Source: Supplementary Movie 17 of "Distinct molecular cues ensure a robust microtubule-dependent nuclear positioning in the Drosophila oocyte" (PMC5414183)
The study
The authors film living, dissected Drosophila egg chambers to ask how microtubules and other factors move and position the oocyte nucleus during mid-oogenesis. They use 3D live imaging, laser ablation and gene knockdown.

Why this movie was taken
It belongs to an assay for locating sites of microtubule formation. Egg chambers were incubated for 1 h in colcemid, which depolymerises microtubules, and the drug was then inactivated with UV light (a local UV laser, according to the caption). The egg chamber expresses EB1-GFP, which binds growing microtubule plus ends; this is the only marker, shown in greyscale. The single panel is a close-up of the oocyte nucleus, the large round dark area, and the surrounding cytoplasm. Imaging was by spinning disc confocal microscopy. The printed clock runs from 0 to 398 sec; many frames are duplicates. No scale bar is visible. The exact moment of UV exposure relative to the clock is not stated.

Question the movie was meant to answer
After the drug is inactivated, does the EB1-GFP signal change, and if so where and when?

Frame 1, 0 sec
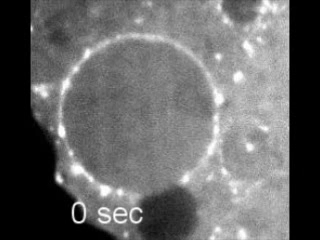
The oocyte nucleus sits close to the cell edge, surrounded by cytoplasm whose microtubules normally help move and hold it in place. EB1 binds the growing plus ends of microtubules, so in an untreated cell EB1-GFP would be expected to form short, moving comets, while unbound EB1 gives a diffuse haze. Work on Drosophila oocytes has placed microtubule-organising sites at the cortex, at the centrosomes and around the nucleus. Colcemid binds tubulin and strips away dynamic microtubules. UV inactivates the drug, so the first places where EB1 gathers again should reveal where polymer forms.

At this time point the cell looks consistent with a largely depolymerised network: cytoplasmic EB1 is mostly diffuse, and no array of comet-like streaks radiates from the nucleus or the cortex. EB1-GFP nevertheless outlines the nuclear envelope, with bright foci concentrated on the side facing the nearby cell edge and a few on the opposite side. These could be drug-resistant microtubule remnants, organising centres holding EB1, or aggregates; one still frame cannot separate them, or show whether regrowth has begun, since the UV timing is unknown. Other puncta lie in the cytoplasm. The dark round bodies that exclude EB1, one against the nucleus, are probably yolk or lipid storage organelles.

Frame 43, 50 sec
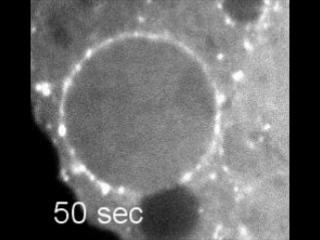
The oocyte shows no sign of microtubule regrowth over these 50 sec: EB1 stays diffuse in the cytoplasm, no comets leave the nucleus or the cortex, and the signal along the nuclear envelope does not visibly build up. The large perinuclear foci hold their places, including the chain facing the nearby cell edge. EB1-marked ends grow at about 0.23 micrometres per second in untreated Drosophila oocytes (PMC5643094), so a freely growing plus end should have moved visibly by now. These foci are therefore stable accumulations, probably organising material, short resistant polymer or aggregates, which this marker cannot tell apart. The largest already saturate the display, so a gain inside them would be hidden.

Two smaller accumulations weaken at different times. One in the cytoplasm on the far side of the nucleus halves by about 18 sec and then stays low; the one at the cell edge beside the perinuclear chain holds until about 40 sec and then drops. They may be losing EB1 or slipping out of the focal plane. Either colcemid is still active, or tubulin has been freed but growth has not yet become visible.

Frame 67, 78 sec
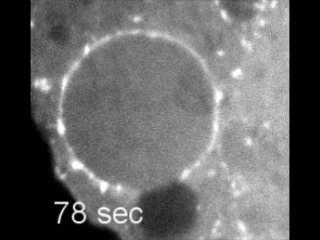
The oocyte still shows no clear microtubule regrowth. EB1 has not formed outward-moving comets, and the strong foci along the nuclear envelope, including the chain facing the nearby cell edge, keep their order and spacing for another 28 sec. This persistence fits anchored accumulations better than freely growing plus ends, though very short growth within a focus would be hard to resolve.

The smaller cytoplasmic puncta are less stable. On the far side of the nucleus, a loose group is reduced to one or two spots, while others shift locally without a shared direction. Small bodies may be diffusing, being carried by residual cytoplasmic motion or leaving the focal plane. The accumulation at the cell edge stays dim, at well under half of its starting signal, and is now only a faint curved group. Its loss was not made good, although a change of plane cannot be excluded.

Between 74 and 78 sec the nucleus, its foci and the cell edge shift together, so this is not migration of the nucleus within the oocyte. A slight focus change could also explain the somewhat sharper envelope signal at 78 sec, which therefore does not establish new polymer.

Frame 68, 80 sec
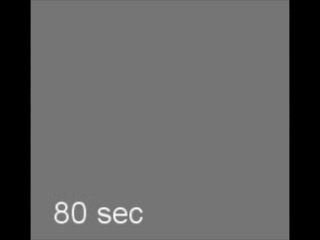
The oocyte cannot be seen at 80 sec: nucleus, cytoplasm and even the dark space outside the cell give way to one even grey. EB1 cannot have redistributed like that within 2 sec, so this says nothing about microtubules. The blank is probably a placeholder or an interruption of imaging during the UV exposure, though the frame does not say so.

If that is right, the preceding 78 sec are the baseline with colcemid still active, which favours that explanation for the missing comets over slow regrowth. The perinuclear EB1 foci would then be structures that persist in the drug, not early products of recovery. UV converts colcemid into photoproducts that bind tubulin poorly, so tubulin in the exposed region should become able to polymerise again. The informative comparison will be whether EB1 first increases at these existing foci, along the rest of the envelope, at the cortex or in the cytoplasm.

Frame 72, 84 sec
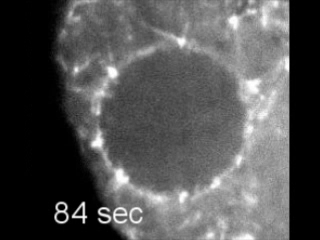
Microtubules have probably begun to regrow in the oocyte, many of them at or near the nucleus. When the cell reappears at 84 sec, EB1 forms fine threads that were absent at 78 sec: a pair leaves a focus on the nuclear envelope and runs into the cytoplasm, and others reach from the envelope toward the cell edge. In other colcemid-treated Drosophila oocytes, EB1 comets leave cortical foci within seconds of a UV pulse (PMC4943857), so UV exposure during the blank would explain the change.

The comparison across the blank is imperfect. The nucleus lies differently against the cell edge, the large dark organelle beside it is gone, and the nuclear haze falls from about 0.7 to 0.46 of the cytoplasmic level. The plane, the field or even the cell may have changed, so it cannot be shown that these foci are the ones seen before. The longer thread already spans over a quarter of the nuclear diameter, so growth may have had more time than the clock suggests.

Regrowth may not be exclusively perinuclear, because short streaks and bright clusters also appear in the cytoplasm and a thread ends near the cortex. One frame gives no growth direction; the threads may be EB1 along the lattice or several overlapping plus ends.

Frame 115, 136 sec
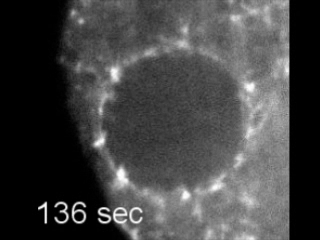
Microtubules now grow outward from sites on the nuclear envelope, in short episodes rather than as a steadily building array. The long pair of EB1 threads seen at 84 sec is largely gone by 110 sec. Then, at the envelope's upper shoulder nearest the cell edge, a focus puts out a streak with a bright end from about 110 sec, which lengthens through 122 sec. The focus at the top of the envelope does the same from 124 sec; by 132 to 136 sec the bright end stands clear of the focus. Outward movement of a bright tip is what EB1 on a growing plus end should show, and no such movement occurred before the blank.

The foci stay in place while these ends leave, as expected of anchored sites from which microtubules grow. Growth may not be only outward: a faint spot probably moves from the cortical side toward the nucleus between 98 and 110 sec. Beside the envelope facing the oocyte interior, EB1 instead marks a small loop that lasts tens of seconds, perhaps around an organelle.

EB1 leaves a microtubule that stops growing, so a lost thread need not mean lost polymer. The early threads may reflect a synchronous burst when tubulin was freed; later fading could involve desynchronised growth, colcemid diffusing back in, or photobleaching, since the haze also dims.

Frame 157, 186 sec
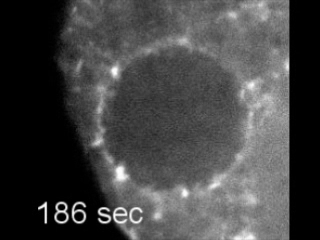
Microtubules grow away from several envelope foci within the same few seconds, without building a lasting array. Between about 146 and 158 sec, the upper-shoulder focus, the brightest focus facing the nearby cell edge and the top focus each send out an EB1 streak. At the shoulder, the tip brightens at 150 sec, separates from the focus by 154 sec and fades by 158 sec. Beside the cell edge, the streak from the brightest focus lengthens from 148 to 154 sec and fades by 160 sec. At the top, a tip at 150 sec lies about twice as far from the focus by 158 sec. These ends travel outward while the foci stay put, which supports growth from or right beside the foci and argues against a simple focus shift. The near coincidence may be chance.

Growth is not shown to be exclusively perinuclear. A short streak near the cortex appears by 170 sec and is still in place at 186 sec, so it is not a free-running comet. A curved thread between the two lower foci is present at 178 sec, ending in a bright spot at 186 sec.

The middle focus facing the cell edge weakens somewhat, perhaps through EB1 loss, bleaching or a focus shift. The small loop beside the envelope facing the oocyte interior persists.

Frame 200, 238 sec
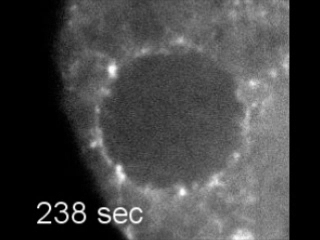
Microtubules around the oocyte nucleus keep turning over without accumulating into a dense array. The top focus again sends a streak outward, first as a short spur at 212 sec and then as a longer thread through 224 sec. Between the two lower foci, the EB1 thread reaching into the cytoplasm lasts much longer than one comet would: it is present at most times from 186 to 230 sec and fades by about 238 sec. It fits repeated growth along one path, or a small bundle, better than a single plus end.

The foci themselves change in strength. The top focus loses about a quarter of its EB1 signal between 184 and 190 sec and does not regain it, and the middle one facing the cell edge dims by 220 sec, flares at 226 sec and is weaker again by 238 sec. Fewer growing ends at these sites would produce this, but a small focus shift could too. The streak near the cortex stays in place until about 220 sec, then weakens.

The nuclear outline changes little, by about one or two per cent of its diameter along the upper side. Growing microtubules are known to push on and indent this nucleus, but no clear indentation forms here.

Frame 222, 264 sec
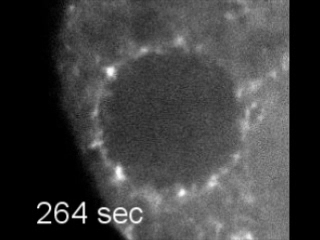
Microtubules around the oocyte nucleus probably continue to turn over locally, still without building a dense array. The clearest gain lies just outside the envelope between the two lower foci. EB1 forms a short streak there by 246 sec, which broadens and slants away from the nucleus through 264 sec. Lasting nearly 20 sec, close to where the earlier thread faded, it fits renewed growth of several plus ends in one place, or a small bundle, better than a single passing comet, although a cluster drifting into focus could look similar. A faint thread above the top focus, visible at 256 sec, has faded by 264 sec.

The main foci keep their order. The middle one facing the cell edge stays dim and alternates between a blob and a short bar pointing outward, so it shows no sustained growth. On the side facing the oocyte interior, EB1 outlines a second small loop by 260 sec, perhaps around another organelle.

The nuclear outline shows no clear indentation, so these frames give no support for microtubules pushing on it.

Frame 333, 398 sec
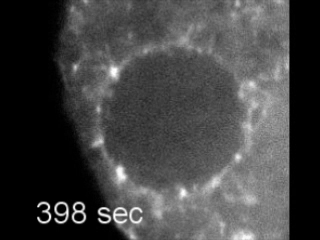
The oocyte's recorded recovery ends at 264 sec. At 266 sec the long pair of EB1 threads suddenly stands again on the top focus, and every other thread, focus and speck returns to its 84 sec state. No regrowth could restore the whole cell, including its brightness and image noise, in 2 sec: the movie is replaying the earlier sequence. From 266 to 398 sec each image matches the one 182 sec earlier, so the view at 398 sec is the oocyte at 216 sec.

This last stretch therefore adds no new biology. The thread between the two lower foci, the diffuse top focus with its faint outward streak and the bright spot near the cortex are the 216 sec structures seen again. They are not evidence of sites recurring or lasting to 398 sec. Nor does the nucleus recover its shape or colcemid get a second UV pulse.

The response can be judged over about three minutes after the blank, from 84 to 264 sec. Over that time the oocyte shows repeated short growth from perinuclear sites, no dense array and no migration of the nucleus. Whether a network forms later is not recorded.

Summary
Microtubules in the oocyte grow when free tubulin adds to their plus ends, where EB1 binds. Colcemid blocks this by binding tubulin, and UV releases the block. From 0 to 78 sec, EB1 formed a smooth rim around the nucleus with stationary foci, plus diffuse haze and scattered puncta, but no moving comets, consistent with suppressed growth. The blank at 80 to 82 sec probably marks UV exposure. By 84 sec, EB1 formed threads from the envelope into the cytoplasm; the most prominent pair was largely gone by 110 sec. Short streaks then left the top, upper-shoulder and brightest edge-facing foci repeatedly, with bright tips moving outward, clearest at 110–122, 124–136 and 146–158 sec. No dense array formed by 264 sec.

From 266 sec the movie replays the images from 84 sec onward, so 398 sec shows the oocyte at 216 sec. The real record after the blank lasts about three minutes. The view also changed across the blank: the nucleus lies differently and the large dark organelle is missing, so foci before and after cannot be matched.

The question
Largely yes. EB1-GFP changes after the presumed drug inactivation: threads absent at 78 sec are present at 84 sec, then EB1 tips move outward from foci on the envelope. Movement just outside the envelope is biased outward after the blank and not before. This supports regrowth from, or right beside, perinuclear sites, in line with other work naming the oocyte nucleus a microtubule source (PMC10814754). Cytoplasmic and cortical streaks leave other sites open, and the close-up shows little of the cortex. UV timing is inferred, and the changed view weakens the before–after comparison. EB1 also cannot tell new nucleation from regrowth on surviving minus ends, as proposed for cortical Patronin foci in this oocyte (PMC4943857).

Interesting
1. Some envelope foci fire repeatedly, and three did so within about 10 sec (146–158 sec). The foci may share a supply of freed tubulin, or the timing may be chance. Confidence is moderate for repeated firing, low for synchrony. Fast 3D imaging with γ-tubulin, Patronin and centrosome markers, and ablation of one focus, would test what the sites are.

2. The nuclear interior darkens relative to the cytoplasm across the blank, from about 0.7 to 0.46. EB1 might leave the nucleus for growing ends, but in the companion colcemid movie nuclear Jupiter-GFP also falls in abrupt steps, so bleaching, UV or a changed view is at least as likely. Low confidence. UV without colcemid, in one fixed plane, would separate these.

3. EB1 marks a thread between the two lower foci for much of 176–230 sec and again at 246–264 sec, and a small loop beside the envelope facing the interior lasts tens of seconds. Both outlast single comets, so they may be bundles or microtubules guided around an organelle. Low confidence. Tubulin and membrane markers would help.

